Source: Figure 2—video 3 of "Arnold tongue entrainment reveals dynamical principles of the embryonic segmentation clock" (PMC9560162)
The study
The authors culture posterior presomitic mesoderm from E10.5 mouse tailbuds as a flat, quasi-two-dimensional explant ("2D-assay") on fibronectin-coated glass in a microfluidic chip. They give regular drug pulses and follow fluorescent reporters of the clock that times segment formation.

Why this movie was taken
It adds a segmentation marker to the other readouts. Explants carry Mesp2-GFP. Columns: CTRL (DMSO pulses), then DAPT SAMPLE A and SAMPLE B (2 µM DAPT, a drug acting on Notch signalling). Pulses come every 170 min; the standard pulse is 30 min. Top row: brightfield. Bottom row: Mesp2-GFP on a colour scale from dark (min) to pale yellow (max). Ovals labelled PILLAR, dotted below, are chip pillars holding the sample. In these assays the periphery is where segments form and the centre corresponds to posterior tissue. The standard imaging interval is 10 min; the clock is hh:mm. Scale bar 100 µm. A title card also appears.

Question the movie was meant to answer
When and where do Mesp2-GFP signal and segment boundaries appear, and how does their timing compare between DAPT-pulsed and control explants?

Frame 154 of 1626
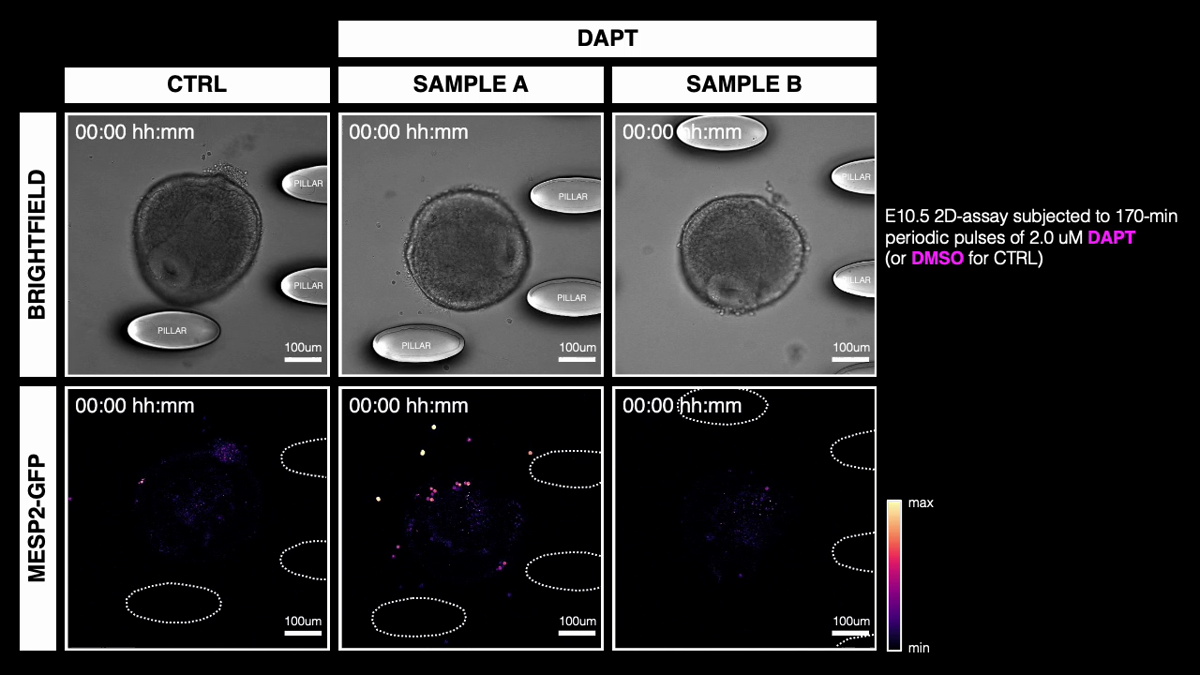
Each explant is a disc of posterior presomitic mesoderm (PSM) cells, mesenchymal progenitors that each carry an oscillator built on Notch, Wnt and FGF feedback. Notch signalling between neighbours keeps their rhythms aligned. In the embryo, FGF and Wnt hold posterior cells immature; as those signals fall, cells slow their oscillations and switch on Mesp2, which needs Notch activity and Tbx6. Mesp2 prefigures the next segment and helps position its boundary. Here that maturation should begin at the periphery and move inward.

DAPT inhibits γ-secretase, so each pulse should transiently reduce release of the active Notch intracellular domain. The test is whether a 170-min rhythm of such pulses sets when segments form, compared with DMSO. Since Mesp2 itself depends on Notch, DAPT could also alter the reporter directly, so boundary timing is a useful second readout.

At 00:00 the tissue is still unsegmented: all three explants are compact and rounded, roughly 300 µm across, with no internal clefts. Mesp2-GFP sits near background, with no coherent peripheral band. The bright specks around Sample A and the faint patch beside loose cells at the control's edge are probably autofluorescent debris or dying cells. The oval structure inside each explant may be leftover epithelium from the tailbud, not a somite.

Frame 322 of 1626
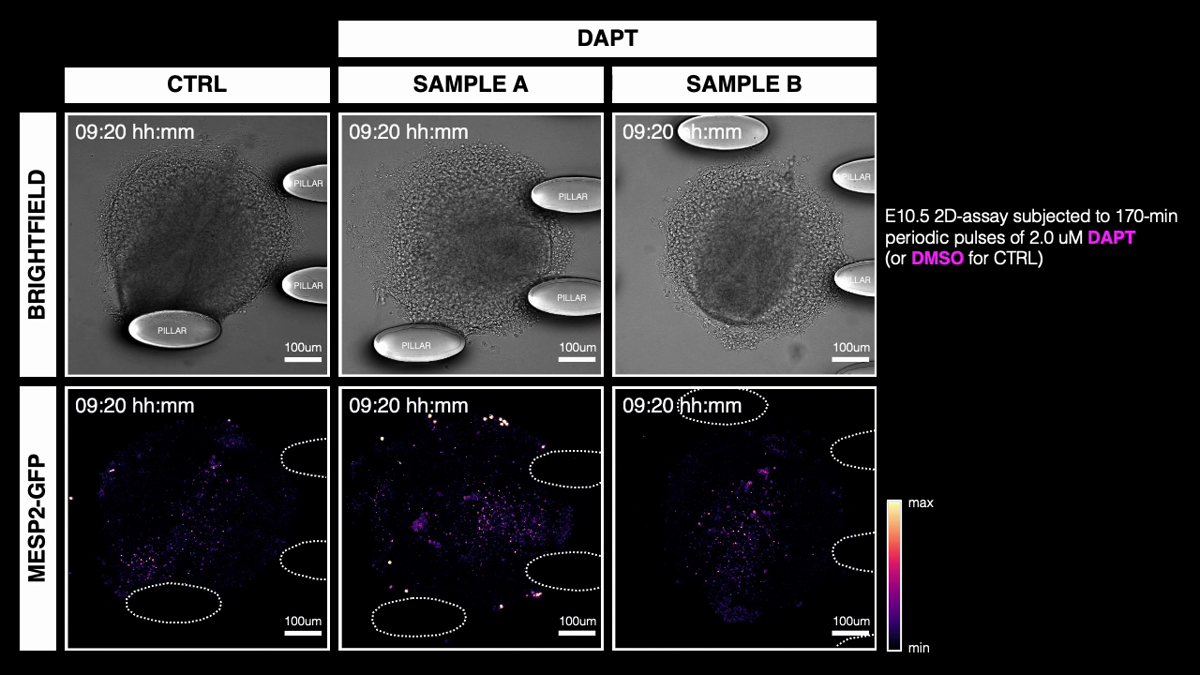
The explants spend these nine hours attaching and flattening rather than segmenting. PSM cells at the rim adhere to the fibronectin, probably through integrins, and crawl outward, so each compact ball becomes a loose mesenchymal sheet around a thicker core, now roughly 500 µm across. Both DAPT explants have a clear fringe of cells by about 03:10. The control also spreads, but its thick part stays against a pillar. Spreading despite about three pulse periods suggests that this DAPT regime does not block adhesion or motility.

Segmentation has not visibly begun: no cleft crosses the sheet, and the smooth arcs beside the cores are probably residual epithelium or the old explant edge, not somite boundaries. Mesp2-GFP forms no peripheral band in any explant. The speckle that gradually strengthens over the thick, posterior-like centres is more likely autofluorescence or dying cells than Mesp2 induction. So control and DAPT timing cannot yet be compared.

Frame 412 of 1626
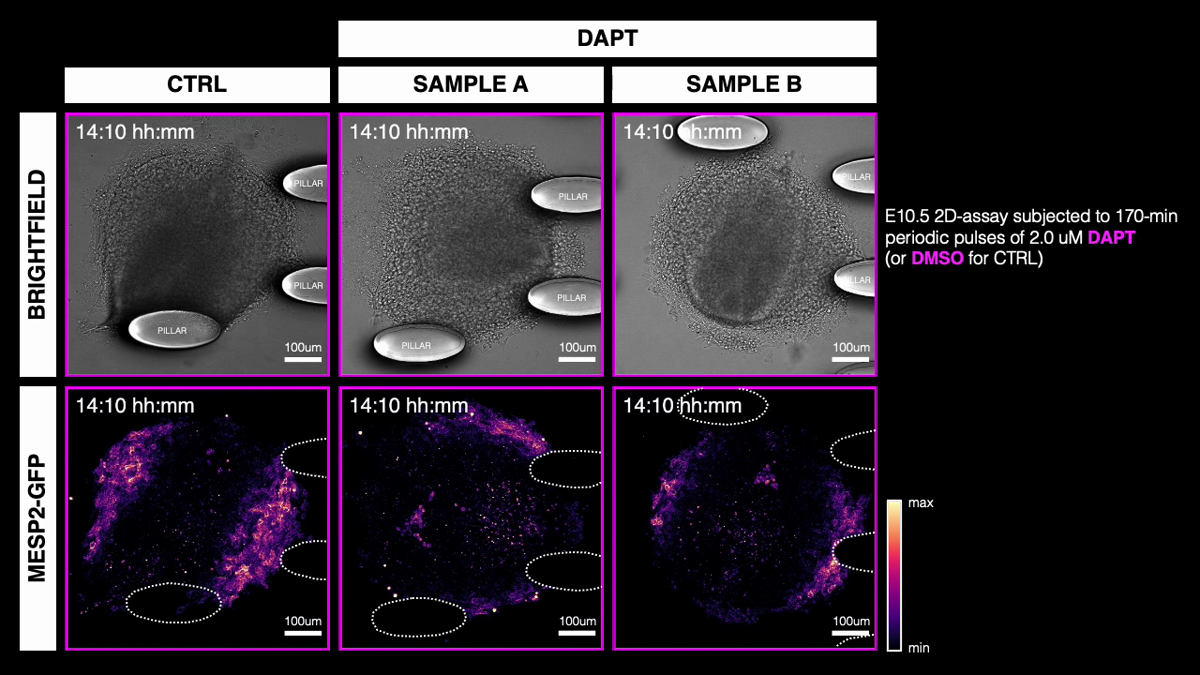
PSM cells at the periphery switch on Mesp2 in discrete waves, the first sign that the clock is being read out as outer tissue leaves its immature state, probably as FGF and Wnt signalling falls there. In the control, both flanks begin to brighten together at about 10:00–10:30, nearly stall around 12:00, then brighten again, fastest at about 13:00 and about 40–50 µm closer to the centre. Two waves some 145 min apart, each in tissue central to the last, fit successive clock cycles better than one slow rise.

The DAPT explants show their first clear wave only at about 13:20–13:30, on both flanks of each, roughly three hours after the control's first. It is narrower and weaker. It peaks just before the pulse marked 13:40–14:10, so that pulse did not start it. Pulsed Notch inhibition may delay maturation, slow the clock or lower Mesp2 transcription; with one control shown, explant variation also remains possible. DAPT does not abolish Mesp2 expression.

The central specks do not join these bands, supporting their reading as background. No new cleft has formed, so Mesp2 induction precedes any visible boundary.

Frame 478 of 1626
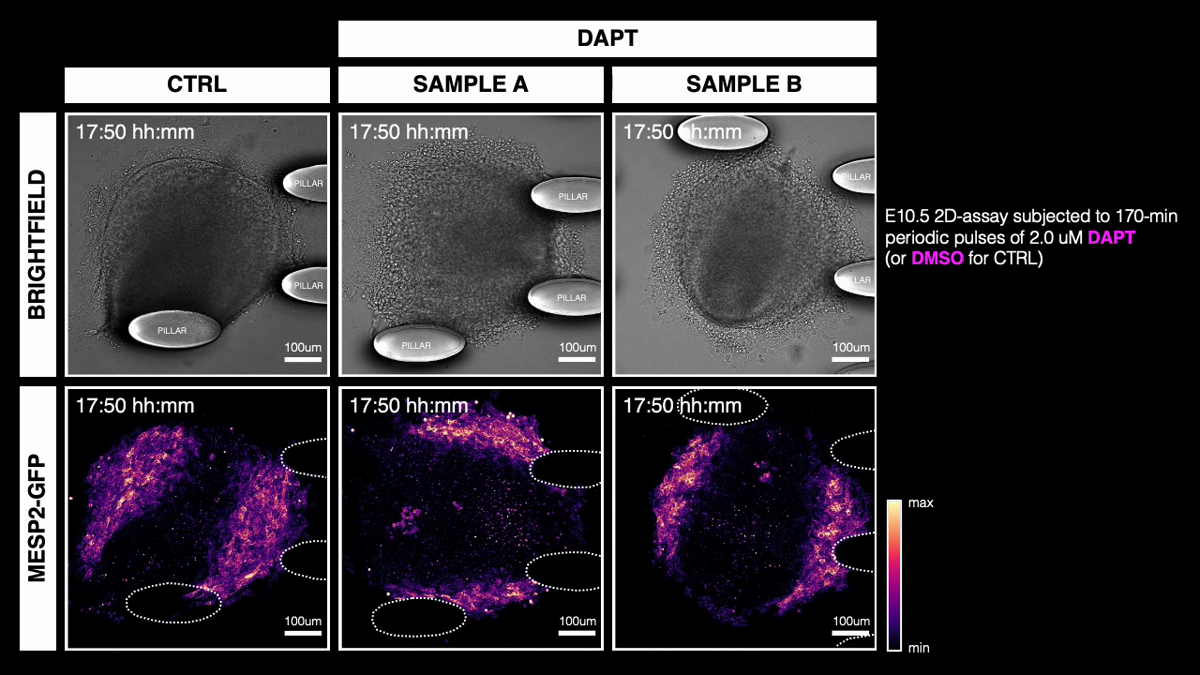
PSM maturation spreads inward in steps: a new block of cells central to the last switches Mesp2 on, the signal plateaus, and the next block follows. In the control, GFP rises fastest at about 15:15 and again at about 17:35, each time nearer the centre, so its cycles can be told apart by when and where reporter rises even though persistent GFP leaves no dark gap between them. The interval stays near 140–145 min.

The DAPT explants make their second step at about 16:10–16:20 in Sample A and 15:50–16:10 in Sample B, roughly 150–180 min after their first, with both flanks of each in step. They largely catch up in brightness, although their bands remain narrower than the control's. This favours a later or slower rhythm over a lasting block of Mesp2 transcription. Their steps fall just before the pulses marked 13:40–14:10 and 16:30–17:00, whereas the control's slip earlier against the same pulses, from about 40 to about 75 min before. GFP does not dip at a pulse, but its persistence could hide a brief Notch loss.

Expression stays on opposite flanks, probably left and right PSM around axial tissue. The control's flank between its two pillars gains a continuous furrow at about 17:10–17:50, well after Mesp2 first came on there, so it is probably an early segment boundary; a fold anchored on the pillars could look similar. No equally clear new furrow is visible with DAPT.

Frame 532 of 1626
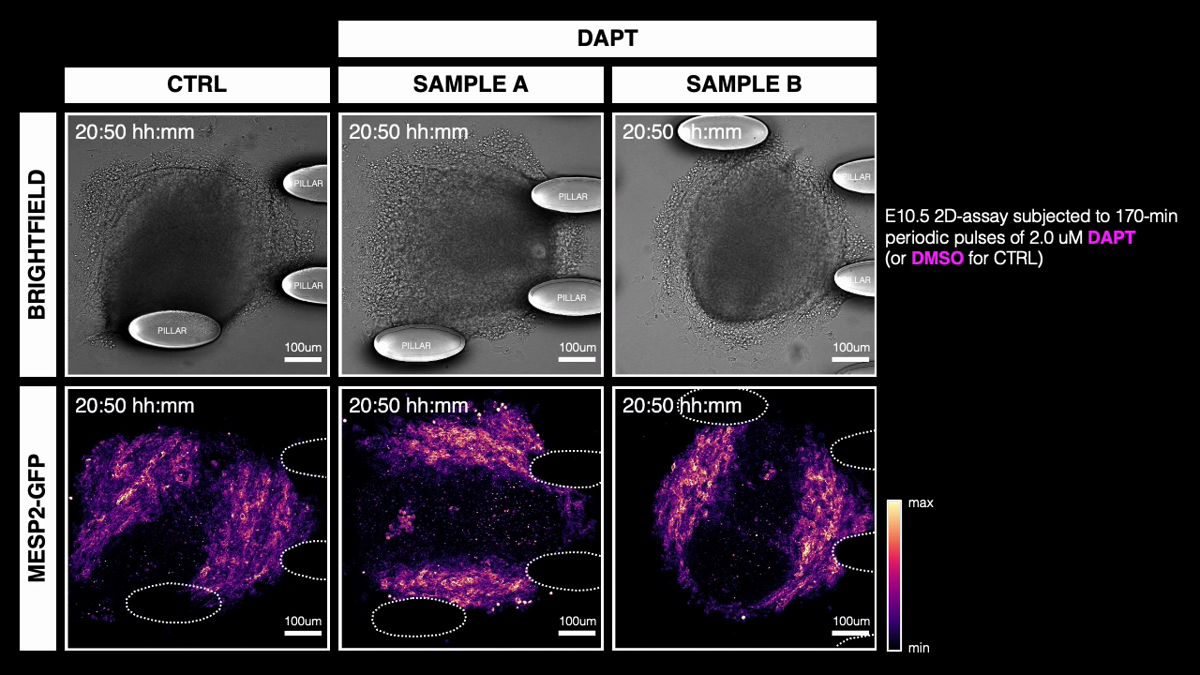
The Mesp2-on front moves inward by one more step in each DAPT explant, as a more central block of PSM matures and the Mesp2-negative core shrinks. GFP rises fastest at about 18:50 in Sample B and 19:10–19:20 in Sample A, on both flanks together and some 165–180 min after their previous step, then nearly stops by 20:30–21:00. Their brightest cells shift to the central part of each band while the outermost tissue stops gaining reporter, as expected if new cells induce Mesp2 while older ones dilute or degrade their GFP. The control makes only a weak step at about 20:00, close to the midline, while its older bands dim and become streaky, so it is further along this handover.

Sample A's step coincides with the start of the pulse marked 19:20–19:50 and Sample B's just precedes it, much as in their previous cycles. The control's now falls between pulses. The pulse does not visibly lower GFP, though stable reporter could hide a brief Notch loss.

Furrows now cut peripheral tissue. The control adds a second one about 60 µm inside its first, between the same pillars, by about 18:30–19:20. Sample A gains a cleft running to the upper pillar by about 19:00–19:40. These are probably segment boundaries, though tissue stretched between pillars could fold in the same places.

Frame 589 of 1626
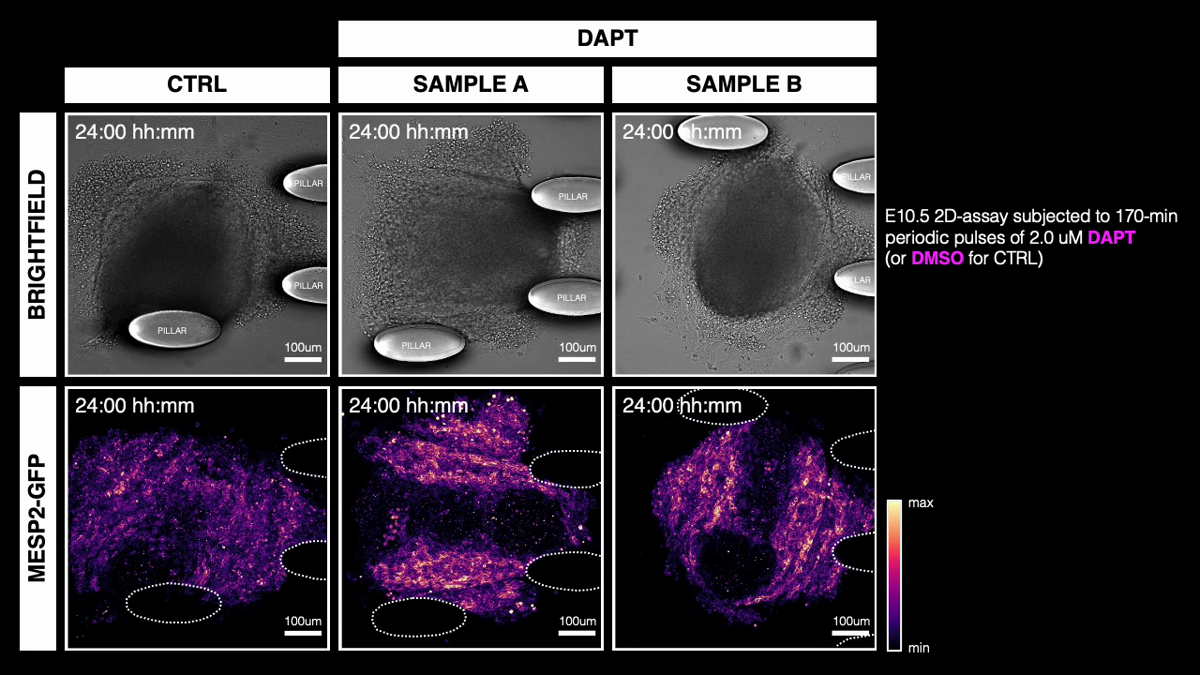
The control explant is leaving its Mesp2 peak while the DAPT explants complete another full step. In the control, the last Mesp2-negative tissue between the flanks fills with weak signal, with a small rise near 22:45, yet GFP fades across both bands, so few cells are probably inducing Mesp2 strongly and older reporter is being lost. Bleaching is less likely, because the DAPT explants stay bright, though thinning of the tissue could contribute.

In the DAPT explants a fourth central block switches on, fastest at about 21:40–22:10 in Sample B and 22:30–22:40 in Sample A, narrowing Sample A's negative core from roughly 250 to 145 µm. Over four steps their intervals average about 168 and 180–185 min, near the 170-min pulse interval, against about 145 min in the control. Sample A's step now falls inside the pulse marked 22:10–22:40, so its phase is not perfectly fixed.

Segment-like clefts multiply. Sample A gains a second deep one by about 21:40 and another by 23:10–24:00, with matching dark gaps in its Mesp2 band. Sample B's outer lobe is cut off by a sharp furrow at about 21:50–22:40, and further furrows form in the control. Their order from outside inward fits successive segment boundaries, although folding near pillars may contribute.

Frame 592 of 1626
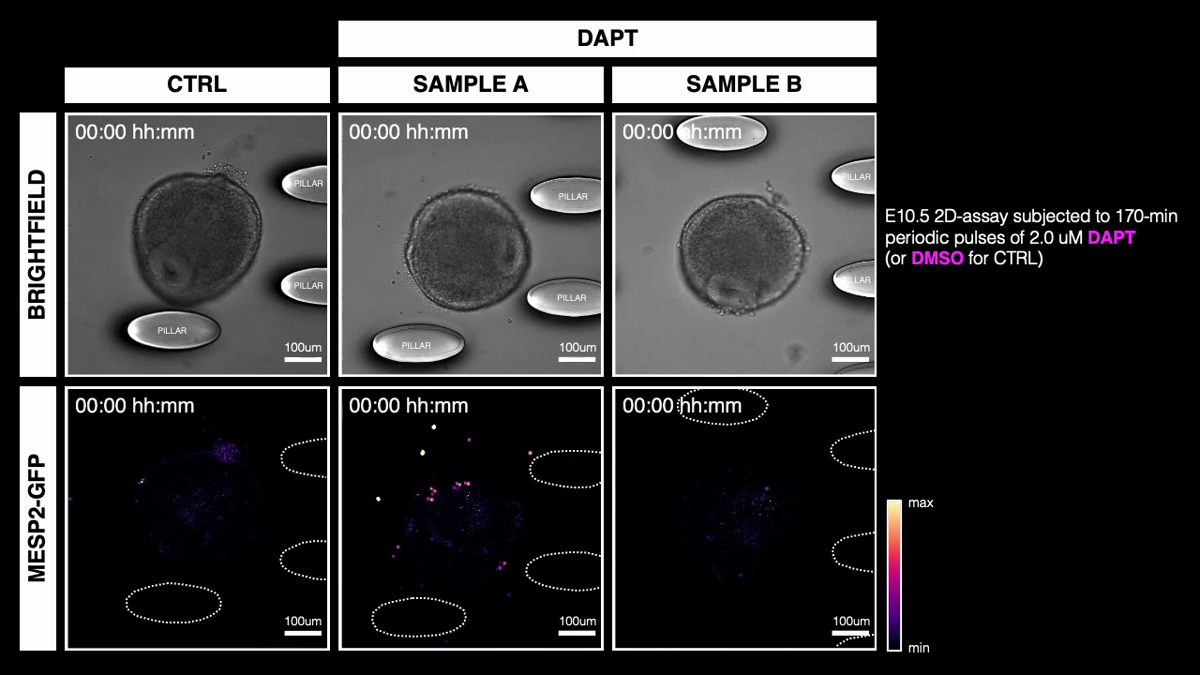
The explants have not reverted: the clock returns from 24:00 to 00:00, so the movie has restarted and this interval shows no new biology. PSM cells could not re-round into smooth discs and clear their Mesp2 reporter at once.

Set side by side, the two time points show the net change: over 24 h, compact, nearly Mesp2-negative tissue spreads into a sheet in which much of the PSM is, or recently was, Mesp2-positive, with or without DAPT. Sample A's round specks glow before any induction, which confirms that such specks are a poor readout of Mesp2.

One reading needs correcting: the negative core is probably not all immature PSM. In each explant, the oval structure at 00:00 lies near a rounded patch that is still Mesp2-negative at 24:00, most clearly in Sample B. That patch may be axial or gut epithelium, which would not be expected to express Mesp2, although tissue movement makes the match tentative.

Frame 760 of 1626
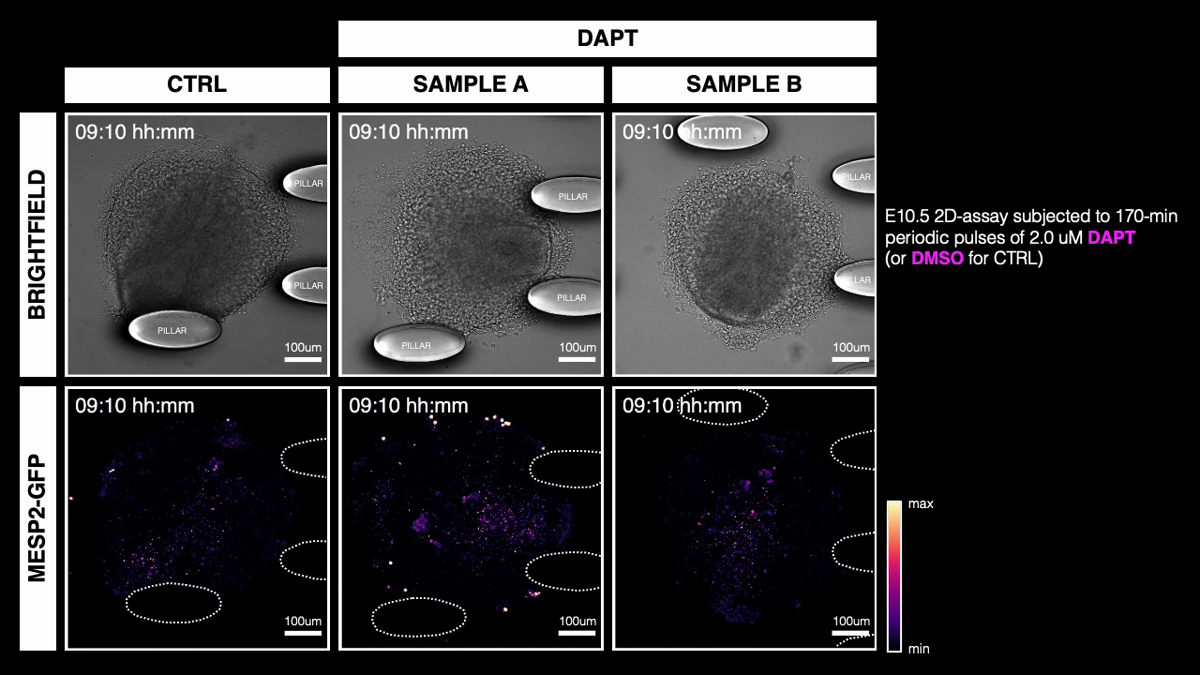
PSM cells are attaching and spreading again because this is the replay of the first nine hours, so it adds no independent evidence about Mesp2 or DAPT. It does clarify the order of spreading. In both DAPT explants, rim cells loosen into a fringe by about 03:00, and the sheet expands fastest between about 01:20 and 06:00, then more slowly, probably as the supply of cells leaving the thick core declines. The control spreads alongside them.

The smooth arcs in the DAPT explants are in place before any Mesp2 band forms, and by 04:30 loose cells have emerged beyond them, most clearly as a lobe outside Sample B's arc. This supports their being the old explant edge or a residual epithelial layer, rather than segment boundaries.

Speckle strengthens over the cores, and small compact patches brighten in both DAPT explants after about 06:00, with another in the control. They are scattered rather than arranged along the flanks, so they are probably dying or autofluorescent cells.

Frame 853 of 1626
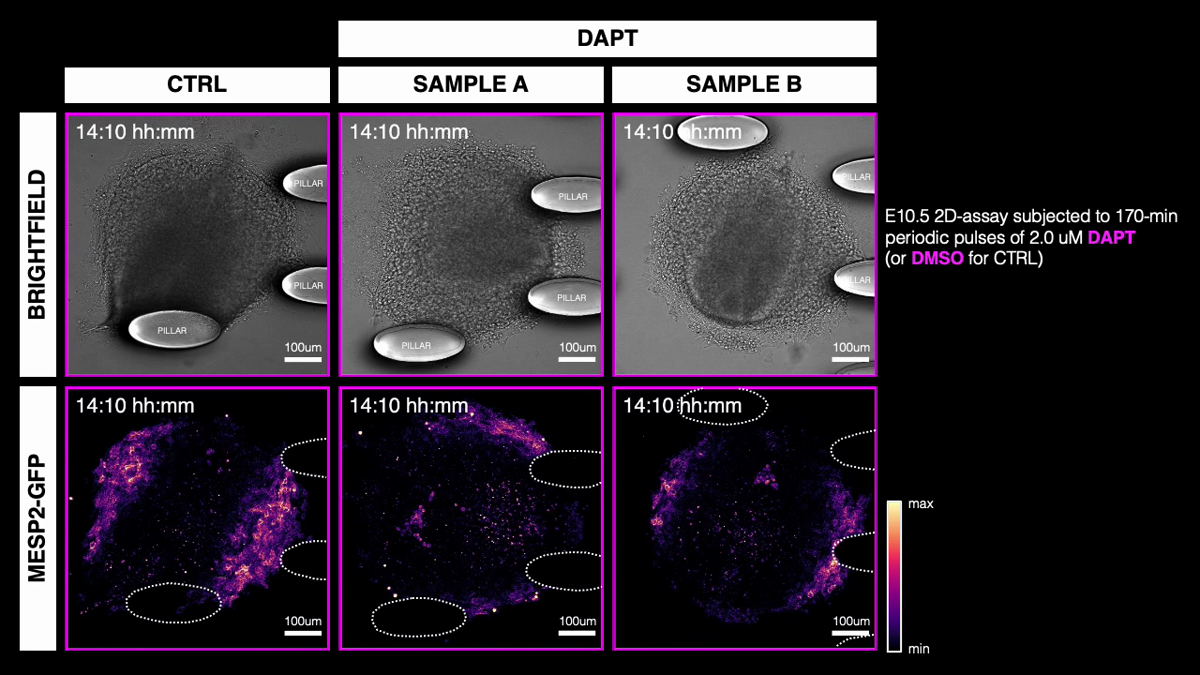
PSM cells at the flanks again switch on Mesp2 in waves; because this is the replay of 09:10–14:10, it refines the timing but is not a second experiment. The control's first wave begins at about 10:00, rises fastest near 10:30 and slows by 11:30–12:00, though GFP never quite stops climbing. The second starts after 12:00 and is fastest near 13:00. On the flank beside the two pillars it is strongest in the more central part of the first weak domain. This fits a new, stronger cycle overlapping older tissue rather than continuous maturation.

In both DAPT explants, the flanks show at most a trace before 12:30, then one clear wave fastest at 13:20–13:30, about three hours behind the control's first and half an hour behind its second. GFP is still climbing at 14:10 but the rate has already begun to fall, and the rise started before the pulse marked 13:40–14:10. The pulse therefore cannot have triggered it; GFP maturing from earlier transcription could carry the later part.

The control's central speckle fades as the flanks brighten, and no new cleft is visible.

